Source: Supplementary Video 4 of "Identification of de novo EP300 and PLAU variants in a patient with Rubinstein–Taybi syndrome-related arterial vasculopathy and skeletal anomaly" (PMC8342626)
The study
The authors sequenced a patient with skeletal and arterial abnormalities and both parents, then used zebrafish to test what two candidate genes, EP300 and PLAU, do in blood vessels. Zebrafish has two copies of each (ep300a/b, plaua/b). Each was knocked down with a translation-blocking morpholino (MO) injected into the yolk at the one-cell stage.

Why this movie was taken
It is one of a set filming blood flow in larvae given control, ep300a, plaub or ep300a plus plaub MO; this one is plaub MO (8.5 ng stated for this MO). It is a Tg(gata1:dsred) larva at 3 days post-fertilization, in which red blood cells carry a red fluorescent protein; vessel walls are not labelled. Single panel, live, anaesthetised and embedded in agarose, lateral view of the trunk, dorsal up, anterior left, with black borders at the sides. The vessels of interest are the intersegmental vessels (ISVs) of the trunk. The methods say flow was recorded for 30 s; frame interval is not given, and no clock or scale bar is visible.

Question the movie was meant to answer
How do red blood cells move through the ISVs of a plaub MO-injected larva?

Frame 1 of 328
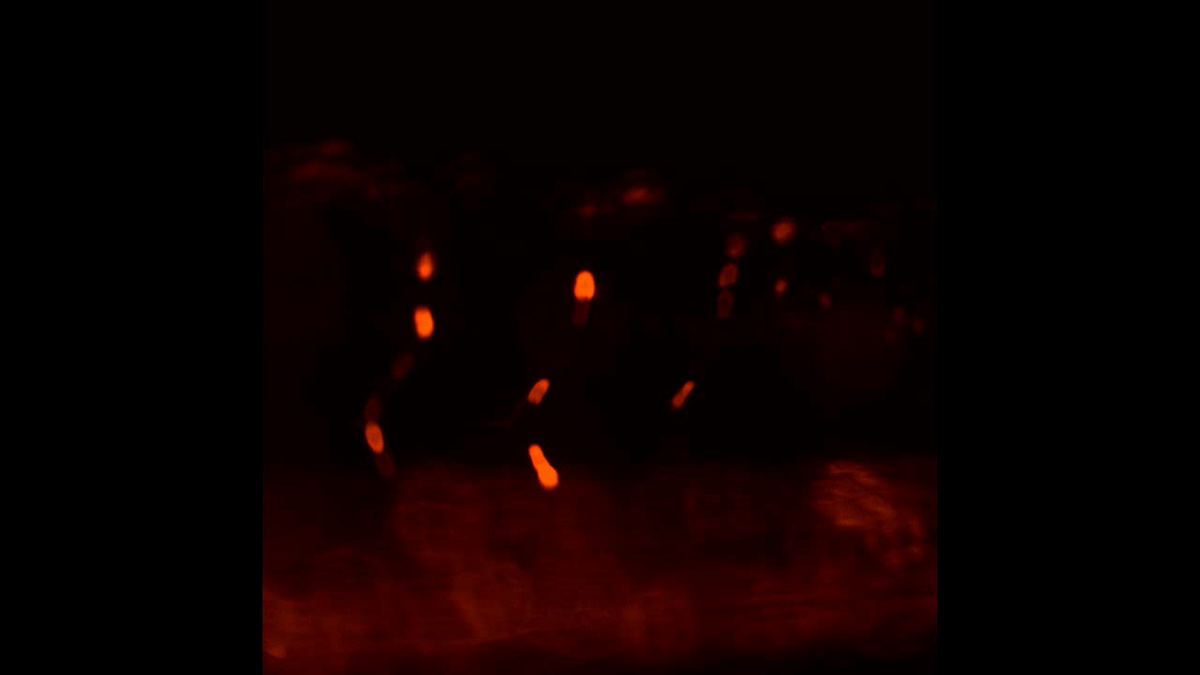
Red blood cells are threading the trunk ISVs of this 3-day larva, and their DsRed traces the perfused channels because the vessel walls are unlabelled. In zebrafish of this age, arterial ISVs carry blood dorsally from the dorsal aorta to the paired dorsal longitudinal vessels, and venous ISVs return it to the posterior cardinal vein. The heartbeat drives this flow, and each ISV is about one red cell wide, so small changes in lumen width or pressure can slow or stop cells. plaub encodes a urokinase-type plasminogen activator, which in other systems helps generate plasmin for fibrin breakdown and matrix remodelling. The movie tests whether flow persists when plaub is knocked down.

At least three ISVs contain cells, so their lumens are open at least along the stretches the cells occupy. The cells are sparse, in single file and elongated along the bent vessel path, as expected in a tight capillary. One club-shaped cell low in the middle ISV is probably deforming in a narrow stretch, though two touching cells could look the same. The diffuse ventral band is probably crowded, fast-moving blood in the aorta and vein. Fainter profiles may be defocused cells or blended frames. One frame cannot show direction, speed or stalling.

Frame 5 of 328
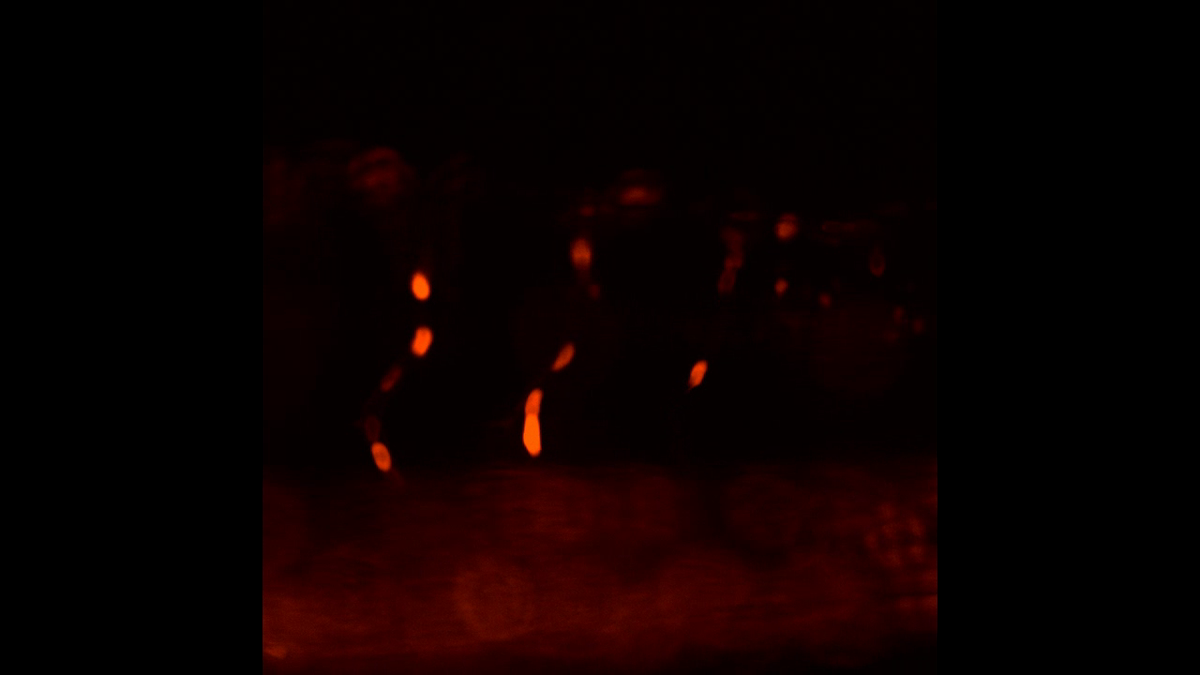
The ISVs are working as a circuit. Red cells climb dorsally in the middle ISV and the more posterior one, so these are probably arterial, while cells in the anterior ISV descend toward the axial vein, as in a venous ISV. Flow therefore persists in at least these three vessels after the plaub MO.

The ascending cells speed up over the interval, most clearly low in the middle ISV, whereas the descending cells move more slowly and steadily. This probably reflects the systolic pressure rise reaching the arterial side and being damped before the venous return, though four frame steps are too few to establish a beat.

The club-shaped profile now looks more like two touching cells, a dimmer one leading a brighter one, rounding the bend without stalling. Some faint profiles in the anterior ISV descend with the others, so they are probably dim red cells. Several small dorsal spots posteriorly stay put, and could be stationary blood cells or non-blood signal.

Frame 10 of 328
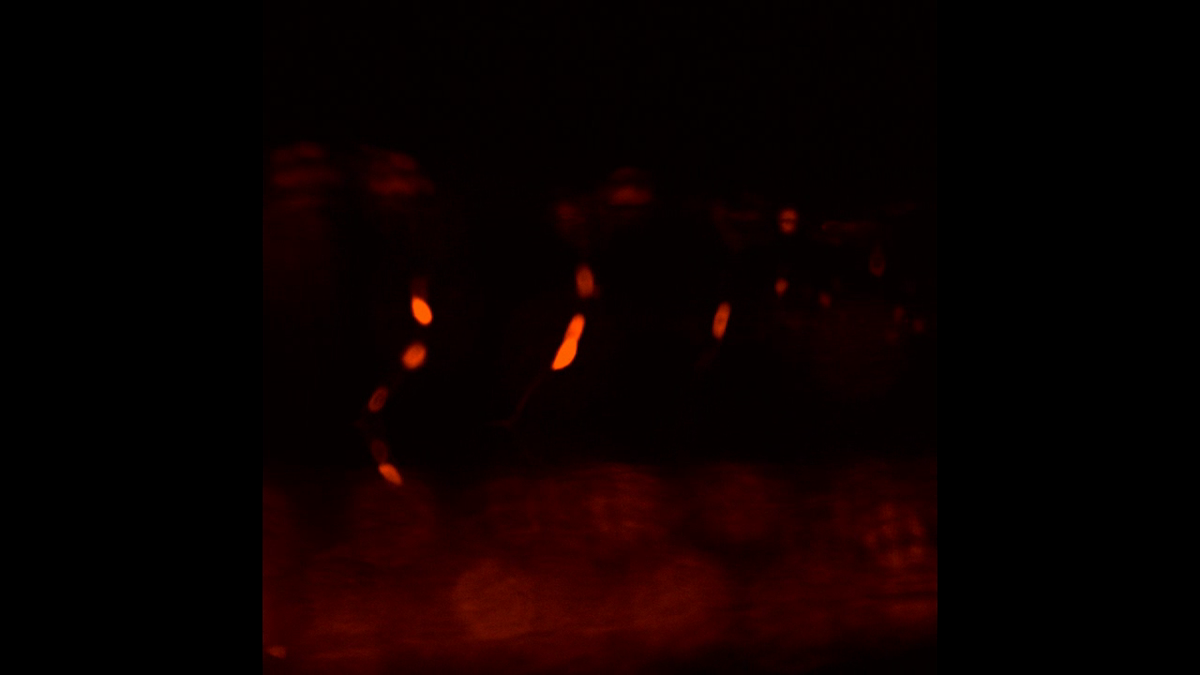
Arterial inflow is pulsing rather than steady. The joined red cells and the cell ahead of them in the middle ISV keep accelerating until about frame 8, then slow while still climbing. The cell in the posterior ISV also speeds up and eases, perhaps slightly later. This fits a systolic push beginning to decay and strengthens the earlier pressure reading; a rise and fall this brief could belong to a single heartbeat.

In the anterior ISV, the cells still descend in file at about a quarter of the middle ISV's speed, with little pulsation, and the lowest one tilts toward the axial vein.

The middle-ISV cells keep their spacing around the bend, so they probably ride one plasma column without a blockage. A waist within the bright pair again favours two touching cells. No bright cell has followed them, so mostly plasma probably fills the lower stretch. Red cells ahead blur dorsally, probably entering the longitudinal vessel out of focus. The small posterior dorsal spots remain fixed, outside the moving stream, but the larger rounded one beyond the top of the posterior ISV creeps dorsally and narrows, so it is probably a slow red cell.

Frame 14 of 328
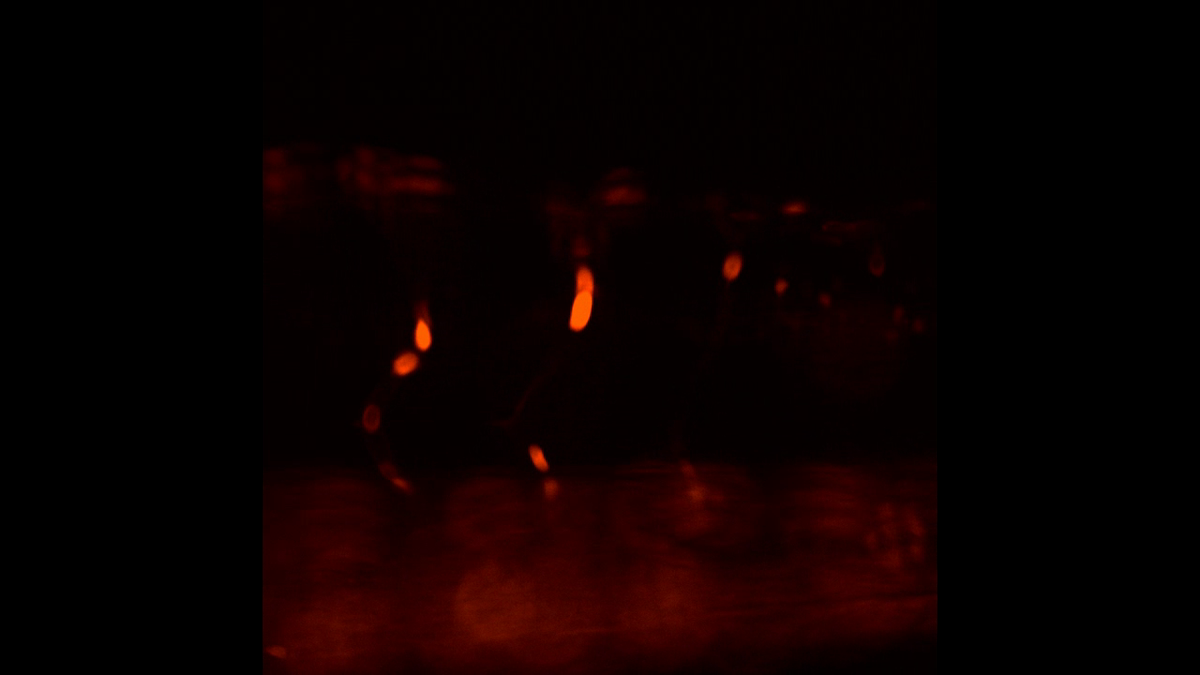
A new arterial pulse is driving the ISVs. In the middle vessel the touching pair climbs slowly at first, then about doubles its speed by frame 14, so with the earlier slowing this trough and rise is probably most of one cardiac cycle. Two red cells have meanwhile entered the vessel's ventral root in turn, the first becoming clear at frame 12 and climbing faster, probably drawn from the dorsal aorta. The plasma-filled stretch behind the pair was therefore a gap in red cell supply, not a block. The posterior ISV's cell also climbs, and blurred signal at its root may be another entry.

Venous descent in the anterior ISV stays slow. The uppermost cell closes on the rounder one at the bend, which probably crosses a wider or depth-directed segment, since its followers and leaders keep moving. The lowest cell fades toward the axial vein.

The larger posterior dorsal spot flattens as it creeps on dorsally, as a slow red cell joining the longitudinal vessel would; the small spots stay fixed.

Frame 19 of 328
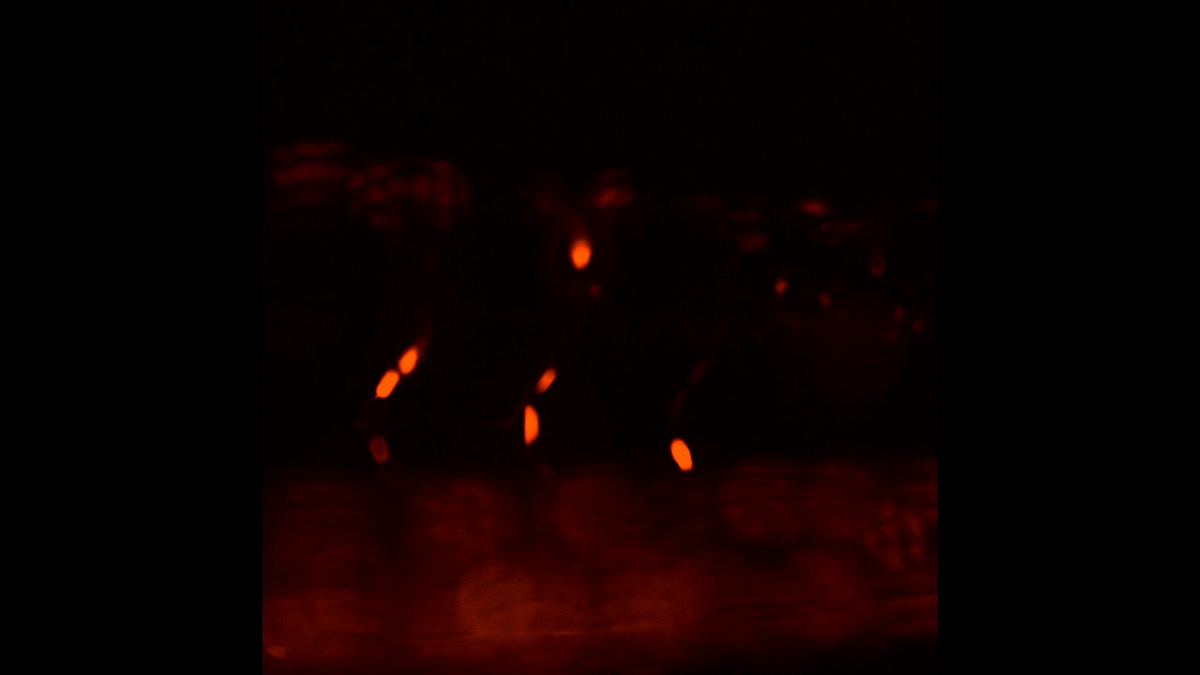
Another arterial beat arrives, and both ascending ISVs are refilling with red cells. Cells in both slow together around frame 16 and speed up again at 17. In the middle ISV the second newcomer climbs slowly out of the root, then moves about three times faster by frame 19, stretching as it goes, while the first rounds the bend ahead. The gap between them widens before levelling off, and both now outpace the older pair dorsally. The lower stretch may be narrower, though vessel depth could also make the pair look slow. The pair's dim leader fades where the ISV meets the dorsal longitudinal vessel.

The posterior ISV's blurred root signal resolves into a climbing red cell, confirming that entry. Its earlier cell turns posteriorly and blurs, while the flattened cell ahead travels posteriorly too, supporting drainage along the longitudinal vessel.

Venous descent stays slow and even. The round cell lengthens on leaving the bend, its follower almost touching, so its roundness was probably local to the bend. No ISV stalls here despite the plaub MO.

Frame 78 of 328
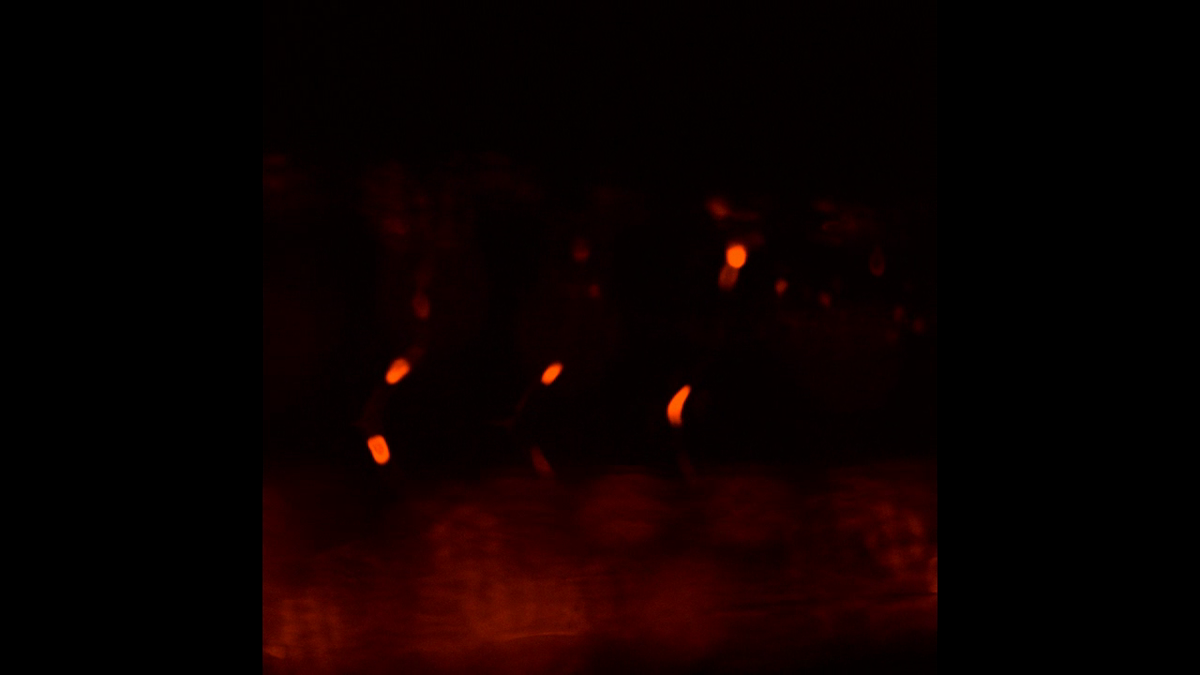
All three ISVs keep their original directions about a dozen beats later, but the posterior ISV has twice nearly stopped. Its red cells slow to about a fifth to a quarter of their usual speed around frames 24–30 and again around 49–57, while the middle ISV keeps climbing and the anterior ISV keeps descending. Both times a bright cell sits in the lower stretch just above the root. A snug cell may briefly raise resistance there, as a red cell's presence is known to reduce flow in zebrafish segmental vessels (PMC5747476); a weak pressure difference would fit as well. The second bright cell, with dim neighbours touching ahead and behind, then climbs in pulses, the strongest near 68–69.

In the middle ISV, a small rounded cell lingers near 27–31 beside a fixed dorsal spot until its follower catches up, so that site may slow some cells. Venous descent continues with less pulsation, fitting damping across the circuit.

Red cell supply is uneven: a close-packed file follows sparse cells in the posterior ISV, then a gap. Successive posterior cells curve at the same ventral bend and round up dorsally, so vessel geometry probably shapes them. Correction: apparently single cells can also look waisted near this bend, so a waist is weak evidence for two cells.

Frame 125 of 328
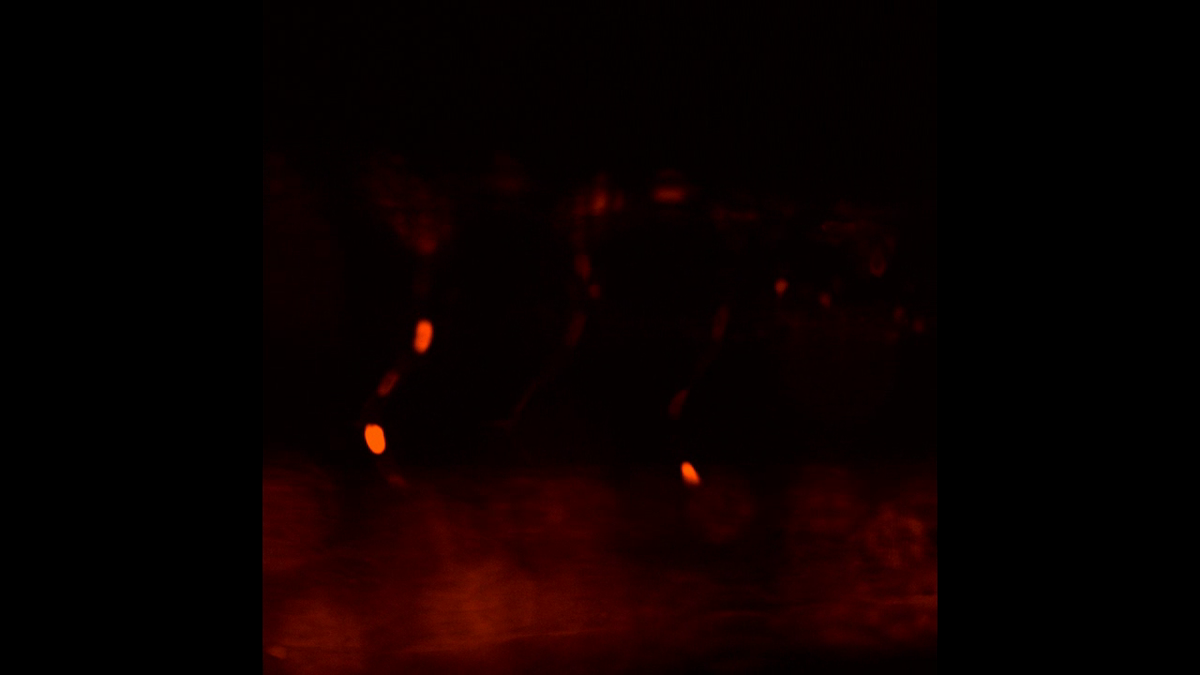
All three ISVs stay perfused in their original directions, and the heartbeat paces both sides of the circuit. Climbing red cells in the middle and posterior ISVs surge together about every five frames; the brief halts at 110 and 122 are repeated frames, not pauses in flow. Venous descent in the anterior ISV swells at the same interval, about a third as strongly and roughly a fifth of a beat later, so damping lowers the pulse without abolishing it.

In the middle ISV, a small bright cell crawls beside the fixed dorsal spot at about 84–91 while a dim cell below climbs up to it, then both move on. The follower's approach shows that this one cell was held back, probably by wall contact or a local pocket, with plasma slipping past.

The dorsal longitudinal vessel links the two sides. Red cells leaving the posterior ISV drift anteriorly there, probably helping supply the venous ISV, so the earlier posterior drainage was not the only route.

Three touching dim cells file through the anterior ISV's ventral bend and leave without jamming, while a bright cell enters the posterior root by 125. Some dim cells have clear rims and darker centres, so they probably carry less DsRed, excluded from their nuclei, rather than merely lying out of focus.

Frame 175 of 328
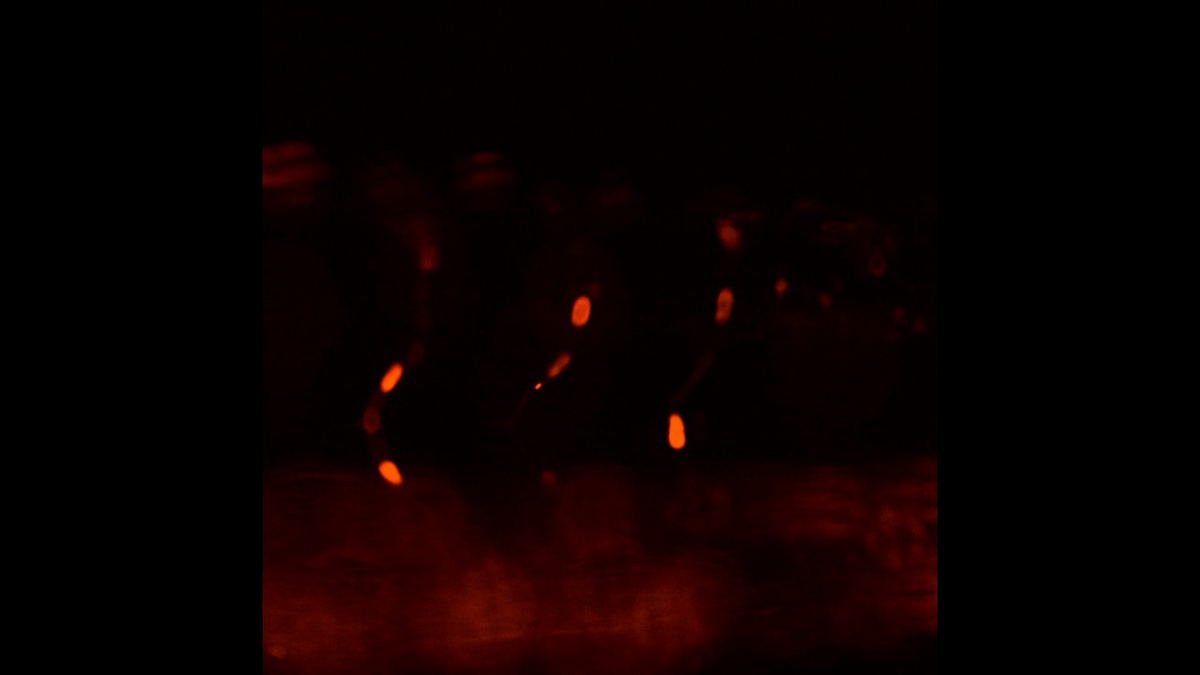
All three ISVs remain perfused in their original directions, with the heartbeat still pacing the circuit. Climbing cells in the posterior ISV surge about every five frames, roughly ten beats over this interval, and drop to about half their peak speed or less between surges. The anterior ISV's file descends more evenly, as expected if the pulse is damped on the venous side.

Arterial entry resumes in the middle ISV after another sparse stretch. Two cells enter it in turn, and a bright one enters the posterior ISV around 168, without blocking it. The second middle cell trails a thin tail, which then parts from it as a tiny bright rod and follows it through the bend. This may be a stretched membrane tether or cell fragment, and it causes no jam.

Correction: a posterior cell dims at the ventral bend and brightens above it, so dimness partly reflects depth, although rimmed dim cells beside sharp bright ones still suggest less DsRed.

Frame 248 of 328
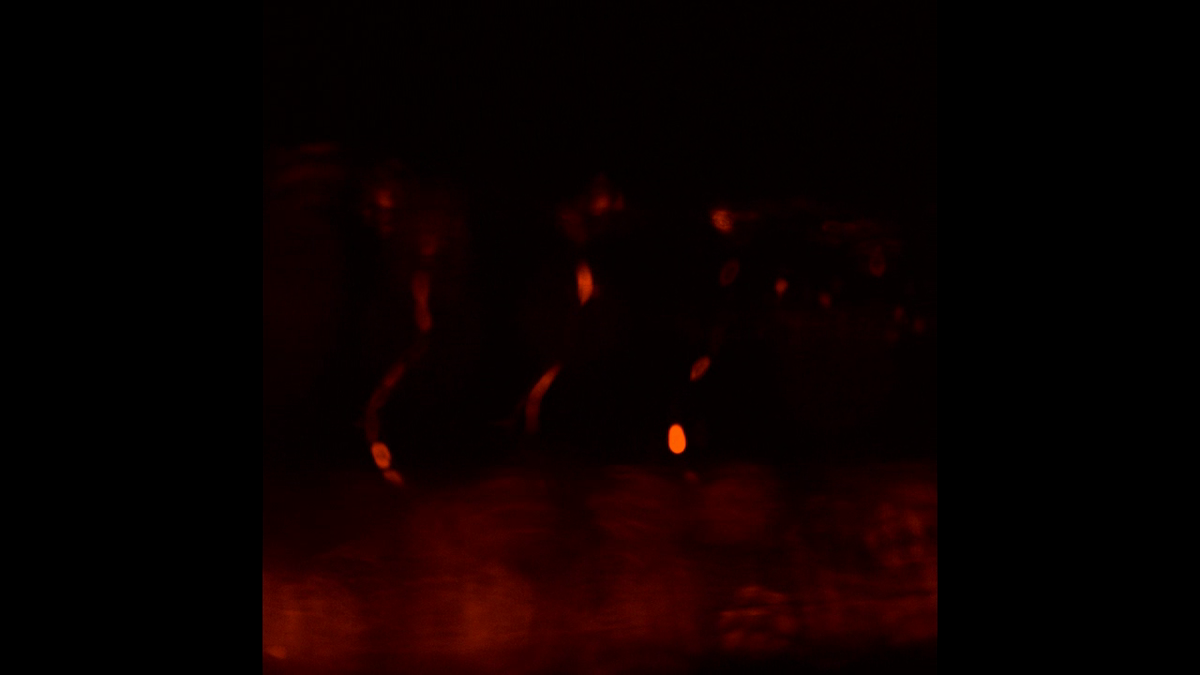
The posterior ISV has nearly stopped while its neighbours keep running. A bright red cell enters its root near 227 and climbs into the lower stretch, and from about 234 it and the dim cells above fall to under a tenth of the usual speed through 248. They keep their spacing, so the whole plasma column has slowed rather than one cell sticking. Red cells in the dorsal longitudinal vessel, from the posterior ISV's junction to near the middle ISV's, almost stand still too. The remaining creep comes in small forward steps roughly a beat apart, so pressure pulses probably still reach the column.

The snug bright cell below or the cell lingering at the dorsal junction could add resistance, as a red cell's presence reduces flow in zebrafish segmental vessels (PMC5747476). Back pressure where the middle ISV's outflow joins would also fit. Other bright cells crossed the same stretch freely, so a cell there is not enough by itself.

Pump failure is unlikely, because middle-ISV cells still surge, slowing only briefly near 240–244, new cells enter, and venous cells descend in the anterior ISV.

Impaired fibrin clearance after plaub knockdown is only a guess; no clot is visible, and this movie alone cannot tie the slowing to the MO.

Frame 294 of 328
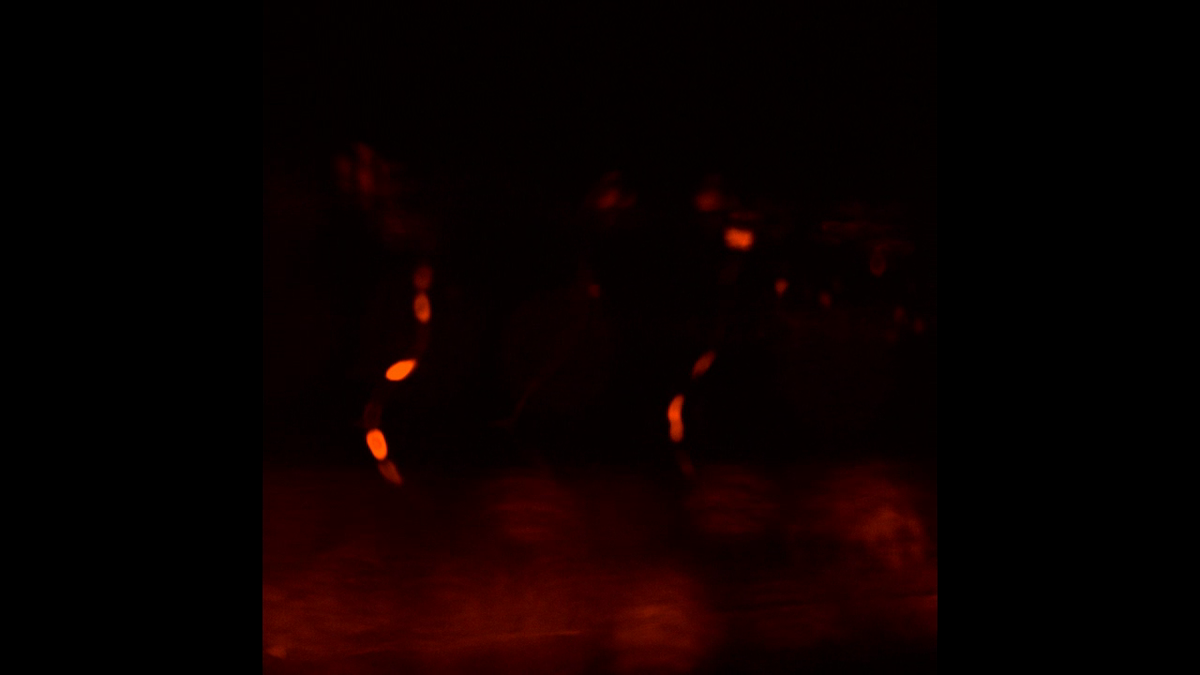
The posterior ISV has recovered, so its near-stop was transient, about four beats long, rather than a lasting block. Its cells creep until about 255, then the column and the cells ahead in the dorsal longitudinal vessel move again within a few frames. Two bright red cells climb it in sequence; the second rounds the bend and reaches the dorsal junction by 294, while a dim and then a bright cell enter from the root. A fixed clot is therefore unlikely, but a plug or snug cell that worked through, or a temporary loss of pressure difference, would fit.

The middle ISV loses its bright cells. Its faint profiles climb, then slow to about a fifth of the usual speed around 281–283, one rimmed cell lingering beside the fixed dorsal spot, and later only a thin trace marks its path. This probably reflects sparse red cell entry, although plasma flow cannot be judged without cells. The spot may be non-blood signal or a lodged fragment.

Venous descent in the anterior ISV continues, with bright cells filing through the bends. One of them arrives from the next anterior segment, moving posteriorly along the longitudinal vessel before turning down near 262, so this venous ISV also drains blood from ahead of it.

